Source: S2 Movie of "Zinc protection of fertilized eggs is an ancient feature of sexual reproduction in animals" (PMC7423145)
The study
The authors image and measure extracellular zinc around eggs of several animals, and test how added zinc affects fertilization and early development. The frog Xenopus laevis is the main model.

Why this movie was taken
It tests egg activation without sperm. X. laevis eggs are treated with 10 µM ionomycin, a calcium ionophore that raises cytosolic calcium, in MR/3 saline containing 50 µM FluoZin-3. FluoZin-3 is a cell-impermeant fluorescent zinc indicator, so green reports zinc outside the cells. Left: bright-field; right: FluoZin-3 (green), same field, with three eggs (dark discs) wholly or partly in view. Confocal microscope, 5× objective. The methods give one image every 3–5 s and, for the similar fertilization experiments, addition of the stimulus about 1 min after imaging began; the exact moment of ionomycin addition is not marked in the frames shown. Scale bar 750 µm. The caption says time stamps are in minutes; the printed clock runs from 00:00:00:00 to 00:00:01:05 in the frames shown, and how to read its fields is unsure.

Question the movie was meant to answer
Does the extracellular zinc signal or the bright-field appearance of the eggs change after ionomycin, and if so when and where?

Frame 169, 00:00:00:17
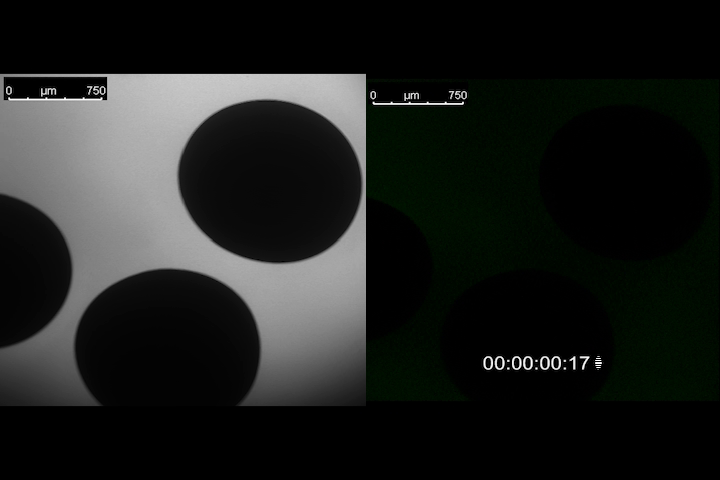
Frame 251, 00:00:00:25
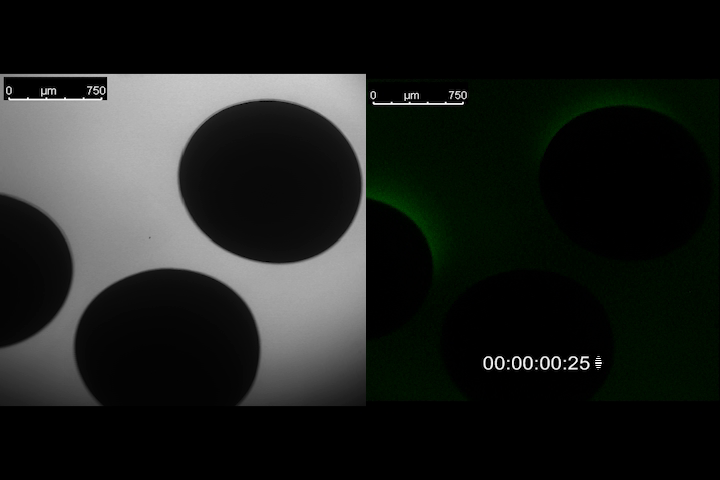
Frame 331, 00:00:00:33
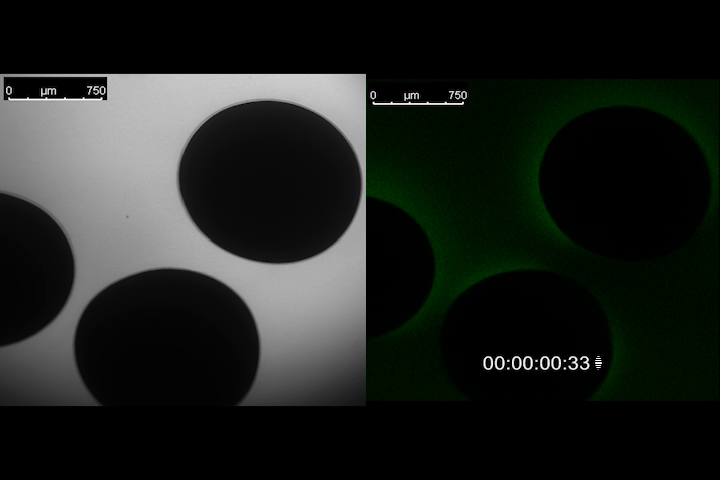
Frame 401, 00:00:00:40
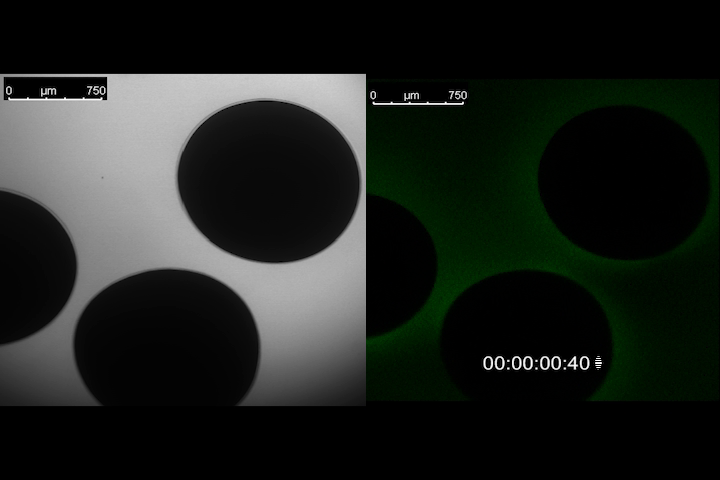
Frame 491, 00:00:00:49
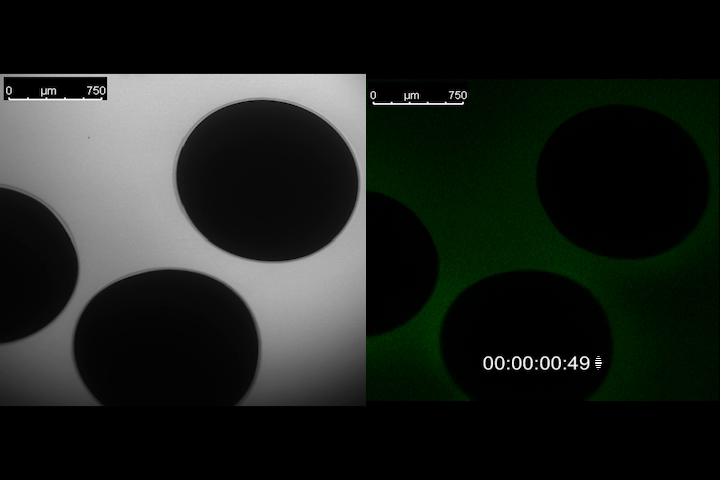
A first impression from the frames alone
Ionomycin starts zinc release over a broad arc and at more than one site, and the fronts close on the last silent patches. Seen: about 700 µm of the fully visible egg's upper margin brightens almost together near clock 20. The third egg lights near the partly visible egg at 26-28 and separately on its far flank at 30-31, and both signals close on its dark shoulder at about 38. Known: sperm normally starts one calcium wave from a point. Inference: the ionophore probably crosses threshold at several places, and the spread may track drug arrival rather than one self-propagating wave. The front covers 8-10 degrees per image, faster than in the sperm-triggered companion if images are 3-5 s apart. Two of the last surfaces to release (the fully visible egg's underside and the third egg's shoulder) face each other across a gap, which fits shielded delivery. The third egg's first site also faces a neighbour, so shielding is not the whole story.

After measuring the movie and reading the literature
Calcium drug releases egg zinc from two sites
When three frog eggs were activated by a calcium-raising drug instead of sperm, zinc appeared first over a wide stretch of edge in two of them and at two separate places in the third; why this happens was not tested.

The tests that would settle the cause (calcium imaging, a volume view, drug from a known side) cannot be run on this movie. What follows is a pattern in three eggs, with an untested explanation.

Zinc leaves a frog egg when cortical granules fuse, so the FluoZin-3 rim traces where activation has reached. With sperm the trace is simple: 2 of 2 eggs show one narrow start (16-20° of rim within 5 s) and two fronts running away from it. In TPEN no rim lights.

In the ionomycin movie all eggs jump at image 7, with schlieren, probably drug addition. The left egg releases from image 17, the fully visible egg from 18-19, the bottom egg from 26. Two of three start broadly, 40° and 48° within one image. The fully visible egg covers 72° (about 800 µm) within two images, so the reader's 700 µm is fair, but it finishes opposite its start and one wave fits it as well as it fits sperm eggs (rms 0.93 images against 0.68 and 1.06). Its faint second dip is not robust.

One of three, the bottom egg, clearly has two sites: upper left at image 26 and far right flank about 28-30, with a shoulder dark until 33-37. Zinc is brightest at the rim at both, so it did not drift in. One uniform wave does not fit (rms 4.62). Two do (0.51), but with one start before the drug, and two sources improve sperm fits too, so I rest the claim on the two minima alone. The shoulder is not the last patch: the lower left fires at 45-47.

Uneven drug arrival is the best explanation, at about one half. First sites roughly face the gap from which the eggs were pushed, but I chose that point afterwards, the nearest egg did not fire first, and the second site does not face it. Shielding fails on the fully visible egg. A hidden origin with unequal wave speed was not tested and stays a serious rival.

Front speeds run about 3-10° per image against 4.3-5.2 with sperm. Some arcs are faster, some slower, and the image interval is uncertain.

The paper's S1 Fig tabulates quicker ionomycin release and plots four regions of one egg, without describing origins. The nearest published result I opened, starfish oocytes in ionomycin, already shows a broad cortical response. What remains new is two zinc start sites on a single Xenopus egg: a modest finding, seen once.

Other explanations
1. One hidden origin in E3, above or below the plane or in its cropped lower part, with unequal wave speed. FOR: E3 starts 7-9 images after its neighbours; the plane is thin (3 µm); the 344-0° side lights almost together (30° per image), as an obliquely arriving wave would. AGAINST: only a uniform-speed version was tested and it failed. An anisotropic version was not tested. Probability about 0.27.
2. Drug arrival alone paints the pattern, without a self-propagating wave. FOR: speeds of 3-10° per image and different delays per egg. AGAINST: E1 and E2 fit one-source waves as well as sperm eggs do. No test separates this from the main explanation without calcium imaging. Probability about 0.13.
3. Intrinsic cortical hot spots (egg axis, damage). Not tested; egg orientation is invisible. Probability about 0.08.
4. Artefact (neighbour zinc, drift, rim fit). Tested: excluded for E3's two sites by radial profiles and three rim definitions; not excluded for E2's dip. Probability about 0.02 for E3.

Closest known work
Nearest: PMC3377674 (starfish, ionomycin; passages opened). Bath ionomycin raises calcium first through the cortex, with a cortical flash in 8 of 9 oocytes. Same: ionophore acts broadly at the surface. Differs: starfish immature oocytes, calcium, no two-site fronts described. What is left as new: two zinc start sites on one Xenopus egg.
PMC7423145 (source; passages and figures opened): ionomycin zinc release, kinetics and a four-ROI order; no origins.
PMC4227238 (review; passages opened): single sperm-started calcium wave at about 10 µm/s; no ionophore geometry in passages read.
PMC12071386 (review; passages opened): ionophores give one broad signal.
PMC4845039 (human zinc spark; passages opened): peripheral zinc with the calcium rise; no origin map in passages read.
PMC13669407 (Xenopus zinc 2026; passages opened): "single, coordinated wave" at fertilization.
Older, non-open frog ionophore literature could not be searched.

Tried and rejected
Repeated frames: each image is held for 10 file frames, so timing is by image. Drift: rims refitted at five times. Neighbour zinc as the source of E3's sites: rejected. E2 second site: not robust, not claimed. Image interval from S1 Fig C: gave 7.1 s per image with zero at image 14.6 instead of 7, so my ROI placement or the egg identity is off; the stated 3-5 s is kept, and at 7.1 s E2's speed advantage over sperm would be small. Mutual shielding of E2 and E3: does not fit E2. Two-source fits as proof: rejected, because they improve sperm eggs too and give start times before drug addition for E3 (image 3) and E1 (image -0.3). A one-source fit to one sperm egg also sat at the speed limit (2.0), so absolute fitted speeds are not used.

